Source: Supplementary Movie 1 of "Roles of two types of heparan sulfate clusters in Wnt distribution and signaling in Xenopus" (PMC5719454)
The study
The authors examine where the secreted signaling protein Wnt8 is found in Xenopus laevis embryos, at the cell surface and elsewhere, and how cell-surface heparan sulfate sugar chains relate to its distribution and signaling.

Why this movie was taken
To follow tagged Wnt8 over time in a living embryo. Wnt8 fused to the fluorescent protein monomeric Venus (mV-Wnt8) was expressed from injected mRNA (1.0 ng per embryo). The single greyscale panel shows mV-Wnt8 fluorescence by confocal microscopy in the animal cap region of a gastrula (stage 11.5), at a subapical level of the superficial cells, below the tight junctions. The field is next to mV-Wnt8-expressing cells, whose inside looks white; the neighbouring cells are dark, with mV-Wnt8 puncta at the cell boundary. There is no other marker for membranes or organelles. Playback is 10 times real speed. The frames shown carry no clock or scale bar, and many frames in the file are repeats.

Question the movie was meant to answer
How do mV-Wnt8 puncta near the expressing cells behave over time?

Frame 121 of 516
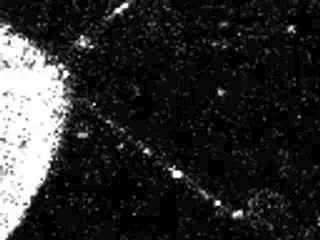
Wnt8-secreting cells sit among non-expressing neighbours in the animal cap, the embryo's outer ectodermal epithelium. From other work, a Wnt is lipid-modified in the endoplasmic reticulum, escorted to the surface by Wntless, and poorly soluble once outside. It therefore depends on partners, including Frizzled/LRP6 receptors and the heparan sulfate chains of membrane proteoglycans, which can hold it, concentrate it or let it pass between cells. Receiving cells can also internalise it with its receptors. The movie asks whether Wnt8 near its source stays anchored, slides along membranes, detaches or is taken up.

At this moment, the expressing cell is packed with mV-Wnt8, its signal too saturated to resolve secretory compartments. Outside it, mV-Wnt8 has reached a boundary between apparently non-expressing neighbours and gathered unevenly there: discrete puncta several cell-surface patches apart, joined by a fainter, broken line. Since these cells are dark inside, this Wnt8 most likely came from the source, and the clustering suggests local binding sites rather than an even coat. A few puncta lie away from the boundary and may be endocytic vesicles, although without a membrane marker they could be on surface folds. One frame cannot show which puncta are stable.

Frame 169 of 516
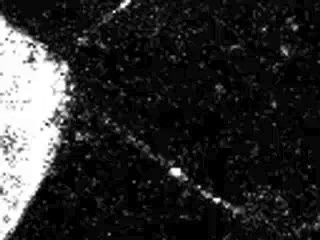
Wnt8 is held unevenly along the boundary: some clusters stay anchored while others are short-lived. The brightest mV-Wnt8 punctum keeps its place and most of its intensity throughout, and a smaller one further from the source also holds position. By contrast, the cluster at the far end of this stretch dims early and leaves only faint signal, and one nearer the expressing cell is lost into the faint line a little later.

The persistent puncta probably mark sites where many binding partners, such as heparan sulfate chains or receptors, sit together, so that Wnt8 is retained even if single molecules come and go; this movie cannot measure that exchange. The fading clusters could have dispersed along the membrane, been internalised or left the focal plane. I see no punctum clearly moving from the boundary into a cell, so uptake is not shown. The faint signal between the lasting puncta flickers in a beaded pattern, without clear directional sliding.

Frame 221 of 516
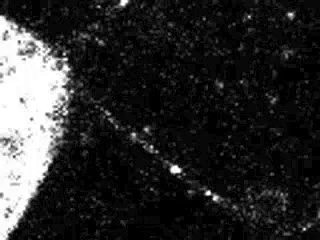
Wnt8 retention at the anchored sites continues while its distribution between them is remodelled. The brightest mV-Wnt8 punctum again keeps its place and most of its intensity. The smaller site further from the source also persists, its signal shifting among closely spaced spots and ending as a pair. This fits a stable binding platform holding Wnt8 within a less firmly held pool.

On the source side, a small punctum appears close beside the boundary about midway through the interval, then stands slightly apart from it, over one neighbouring cell, and is dimmer at the end. It is the first candidate for Wnt8 leaving the boundary, perhaps in an endocytic vesicle, but a membrane fold or a spot entering focus would look similar, and I cannot trace it from a particular boundary cluster. The boundary beside it becomes more beaded, suggesting new or redistributed small clusters. Over the same cell, further from the boundary, two patches of mV-Wnt8 can be followed although their brightness varies: a small one that keeps its place and a larger, looser one that wanders within a small area. Neither travels, so directed transport is not shown.

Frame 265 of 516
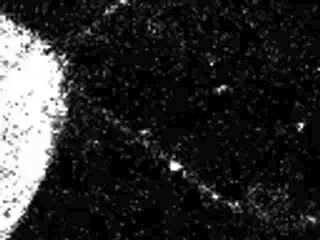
Wnt8 stays anchored at the boundary while a separate mV-Wnt8 punctum makes a fast, directed run across the receiving cell. The brightest punctum again holds its place and intensity. At the smaller site further from the source, one spot persists while its partner comes and goes, so a stable binding site with weaker, changing neighbours still fits.

The candidate for detachment nearest the source does not move deeper. It shifts back onto the boundary line for several views, then off again to a similar place beside it. A single object moving by small amounts, such as a flexing membrane patch or a vesicle tethered near the surface, fits this better than separate clusters forming in turn.

Far from the boundary, a compact punctum brightens within the looser patch seen earlier, then leaves it while dim signal stays behind. In about 4.5 s (the title card gives 150 s in all) it covers roughly a third more than the distance between the two anchored sites, then nearly stops. Its similar brightness at successive steps favours one object over separate spots passing through focus. Such run-and-pause movement would suit an endocytic vesicle carried by a microtubule motor, as dynein carries early endosomes in other cells (PMC3167862), but its entry into the cell was not seen. Another spot over the cell stays roughly in place, so the off-boundary Wnt8 does not behave uniformly.

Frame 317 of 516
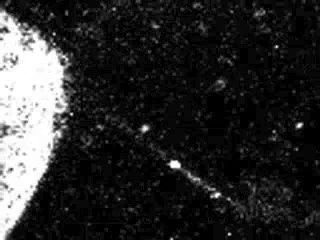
Wnt8 is being held in place both on the boundary and at several spots beside it, with little net movement. The brightest mV-Wnt8 punctum and the smaller one further from the source remain anchored. Between them, a spot brightens briefly near the smaller site, then merges back into a line that ends more continuous. This still fits a weakly held pool around stable binding sites.

The spot just off the boundary nearest the source is visible in every view, keeps nearly the same distance from the boundary line, and ends brighter and more compact. It is therefore being held there, as a stable membrane patch or a vesicle tethered near the surface, and without a membrane marker I cannot choose.

Over the receiving cell, two puncta, including the one that had just run, only jitter while their brightness varies. One ends dim and ring-like, perhaps an endosome with Wnt8 at its rim, though defocus or noise could produce that shape. Neither makes a new run, so the pause after the earlier one lasts through this interval.

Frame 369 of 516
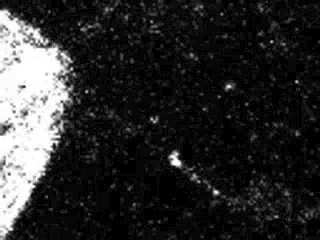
Wnt8 starts to bulge from the brightest anchored site toward one neighbouring cell. Late in the interval this mV-Wnt8 punctum, compact until then, gains a second lobe from one view to the next, on the side facing the large receiving cell, and the lobe is still there at the end. No separate punctum is seen approaching it, and no lobe this bright stood out on that side in any earlier view, so budding from the cluster is more likely than a cluster joining it, although a spot rising from another focal plane could look the same. The receiving cell is probably folding its membrane inward under the cluster, as at the start of endocytosis, but no membrane marker shows the fold.

The small punctum beside the boundary nearest the source moves closer to the line and toward the source, dims and is undetectable for one view. A dimmer punctum then appears about twice as far from the boundary as it had been. If this is the same object, its Wnt8 has moved inward, but the gap means two separate spots remain possible.

Between the two anchored sites, a small cluster appears and persists, so the weakly held pool can probably form new clusters. Over the receiving cell, the ring-like punctum fades, then becomes a compact spot, with only a small late shift. That weakens the case for an endosome with a Wnt8 rim.

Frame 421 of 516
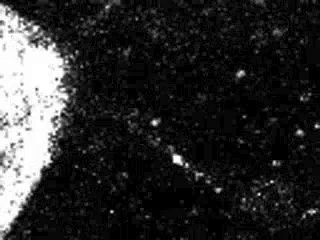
Wnt8 breaks away from the brightest boundary site and moves over the receiving cell as a separate punctum. The lobe on this mV-Wnt8 cluster persists for about 18 s in all (timed from the title card's 150 s), fading and returning, then stands clear as a small spot. In the next three views, about 4.5 s, that spot appears at successive positions leading obliquely away from the boundary and back toward the source, covering about 0.6 of the distance between the two anchored sites and ending bright. The main cluster stays in place behind it.

This sequence of bud, separation and directed movement is what internalisation into a vesicle should look like. From other work, Wnt8 in Xenopus gathers on N-sulfo-rich heparan sulfate clusters that are often internalised with it, and Wnt-receptor complexes can enter by caveolin-mediated endocytosis (PMC7371957, PMC8139832). The movie reports neither the route nor the receptors, and movement along a membrane lying over the cell is not excluded.

The earlier spot just off the boundary fades midway, before the freed punctum arrives close to where it had been, so the bright spot there at the end comes from the anchored site. The faint line toward the source is dimmer than before. Over the receiving cell, one punctum makes an early step away from the boundary, jitters, nearly vanishes and reappears slightly further out, possibly a vesicle in halting motion.

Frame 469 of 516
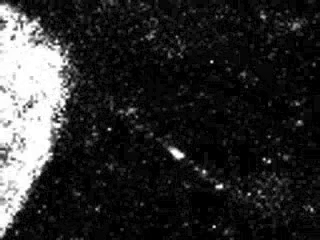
Wnt8 that left the brightest boundary site pauses over the receiving cell and is then lost, while the anchored Wnt8 stays. The freed mV-Wnt8 punctum creeps slightly toward the source over the first few views without going deeper, then disappears from that place as a brighter spot shows much closer to the source, which fades in turn. A hazy cluster already lay at that second place while the freed punctum was still visible. The punctum may have jumped there and merged with it, or faded or left focus as that cluster brightened, so its fate is not settled.

The brightest punctum and the smaller one further from the source keep their positions apart from a slight drift they share, probably tissue movement. The brightest is compact for most of the interval, so the cluster outlasts the loss of its bud. It ends stretched along the boundary, perhaps as neighbouring Wnt8 joins the core, though one view cannot show that.

The faint boundary line is visible through most of the interval and breaks up at the end, which supports a weakly held pool on this stretch. Over the receiving cell, a different punctum, the brightest one away from the boundary, fades with little net travel, so onward transport deeper into the cell remains unshown.

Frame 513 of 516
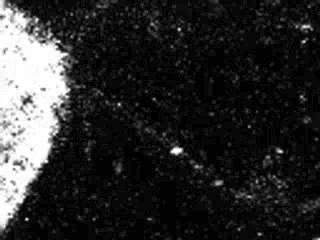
Wnt8 retention at the two main boundary sites lasts to nearly the end of the movie, and no second bud leaves them. The brightest mV-Wnt8 punctum is compact again in the next view and later stretches along the boundary for short periods as the line beside it sharpens. Its stretching therefore looks like brief overlap with the weakly held pool, not lasting growth of the core or a new lobe toward the receiving cell. The release seen earlier thus took only part of the cluster and was a rare event on this time scale. A small cluster between the two sites shifts toward the brightest one and back without merging, so it is probably loosely tethered.

The line toward the source is clearest midway, then becomes broad and broken, which could reflect dispersal or a slight focus change. The punctum that left the boundary does not return to its pausing place. Only a hazy, flickering signal shows where a spot was last seen near the source, and a hazy spot late over the other adjacent cell cannot be linked to it.

Over the receiving cell, a punctum appears and stays put to the end, with dimmer signal beside it. Long retention at the boundary with occasional release by budding fits best, but the movie does not show what becomes of the released Wnt8.

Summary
Wnt8-producing ectodermal cells export a poorly soluble signal, so its range depends on what holds it at neighbouring cell surfaces and on what those cells take in. From other work, Wnt8 in Xenopus gathers on N-sulfo-rich heparan sulfate clusters, which are often internalised with it (PMC7371957, PMC8139832). The title card gives 150 s for the whole sequence, about 1.5 s per new view; I also give frame numbers. At frame 121, mV-Wnt8 lies along a boundary between non-expressing cells as puncta joined by a faint, broken line. The far-end cluster dims early. The brightest punctum and a smaller one further from the source persist to 513, shifting together, probably with the tissue. At 365 the brightest punctum gains a lobe facing one neighbour. The lobe lasts about 18 s, separates at 409 and moves away over that cell, pausing by 421-429, while the main cluster stays. The simplest model is durable clusters within a weakly held, changing pool, from which the receiving cell occasionally buds off part. Steady signal need not mean the same molecules stay bound.

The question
MV-Wnt8 puncta near expressing cells behave in at least three ways. A few stay anchored on the boundary: the two main sites are visible throughout and keep nearly the same spacing. Others are temporary, such as the far-end cluster. Part of the brightest one buds off and moves over the receiving cell: lobe at 365-405, clear of the cluster at 409, then successive positions at 413, 417 and 421. No comparable lobe appears on that side before or after, and no punctum is seen arriving to make it, so internalisation is the best reading. Its limits are the lack of a membrane marker and the single focal plane. The freed punctum stays near the boundary and is lost after 429, possibly merging with a hazy cluster nearer the source, so its fate is open. Nothing here identifies the binding partner or the endocytic route.

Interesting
1. The freed punctum pauses close to where an earlier off-boundary spot had sat for about a minute, with small shifts onto and off the boundary line (first seen near 193, lost by about 393). That earlier spot may also have been internalised Wnt8, held at the same place just under the membrane; its origin was not seen, so this is a guess. A membrane marker, early-endosome markers and fast z-stacks would test it.

2. Only part of the brightest cluster leaves, so an anchored site may act as a platform that is resupplied while portions are taken in. I am confident that a core remains, but its signal is too saturated to measure the loss. The line and the smaller site dim over the movie, which bleaching or focus could explain. Photobleaching single puncta, with labelled heparan sulfate and Frizzled/LRP6, would measure exchange; blocking endocytosis, or specifically caveolin, should stop the budding.

3. One punctum over the receiving cell leaves a looser patch and runs, in about 4.5 s (241-253), a third further than the distance between the anchored sites, then pauses. This looks like motor-driven vesicle transport, though its entry was not seen. Two-colour tracking with endosome markers and microtubule disruption would test it.

4. A diffuse, speckled patch of mV-Wnt8 persists at the far end of the boundary throughout. It could be Wnt8 on an obliquely lying membrane, near a cell vertex or in a perinuclear compartment. Membrane and organelle markers would separate these.

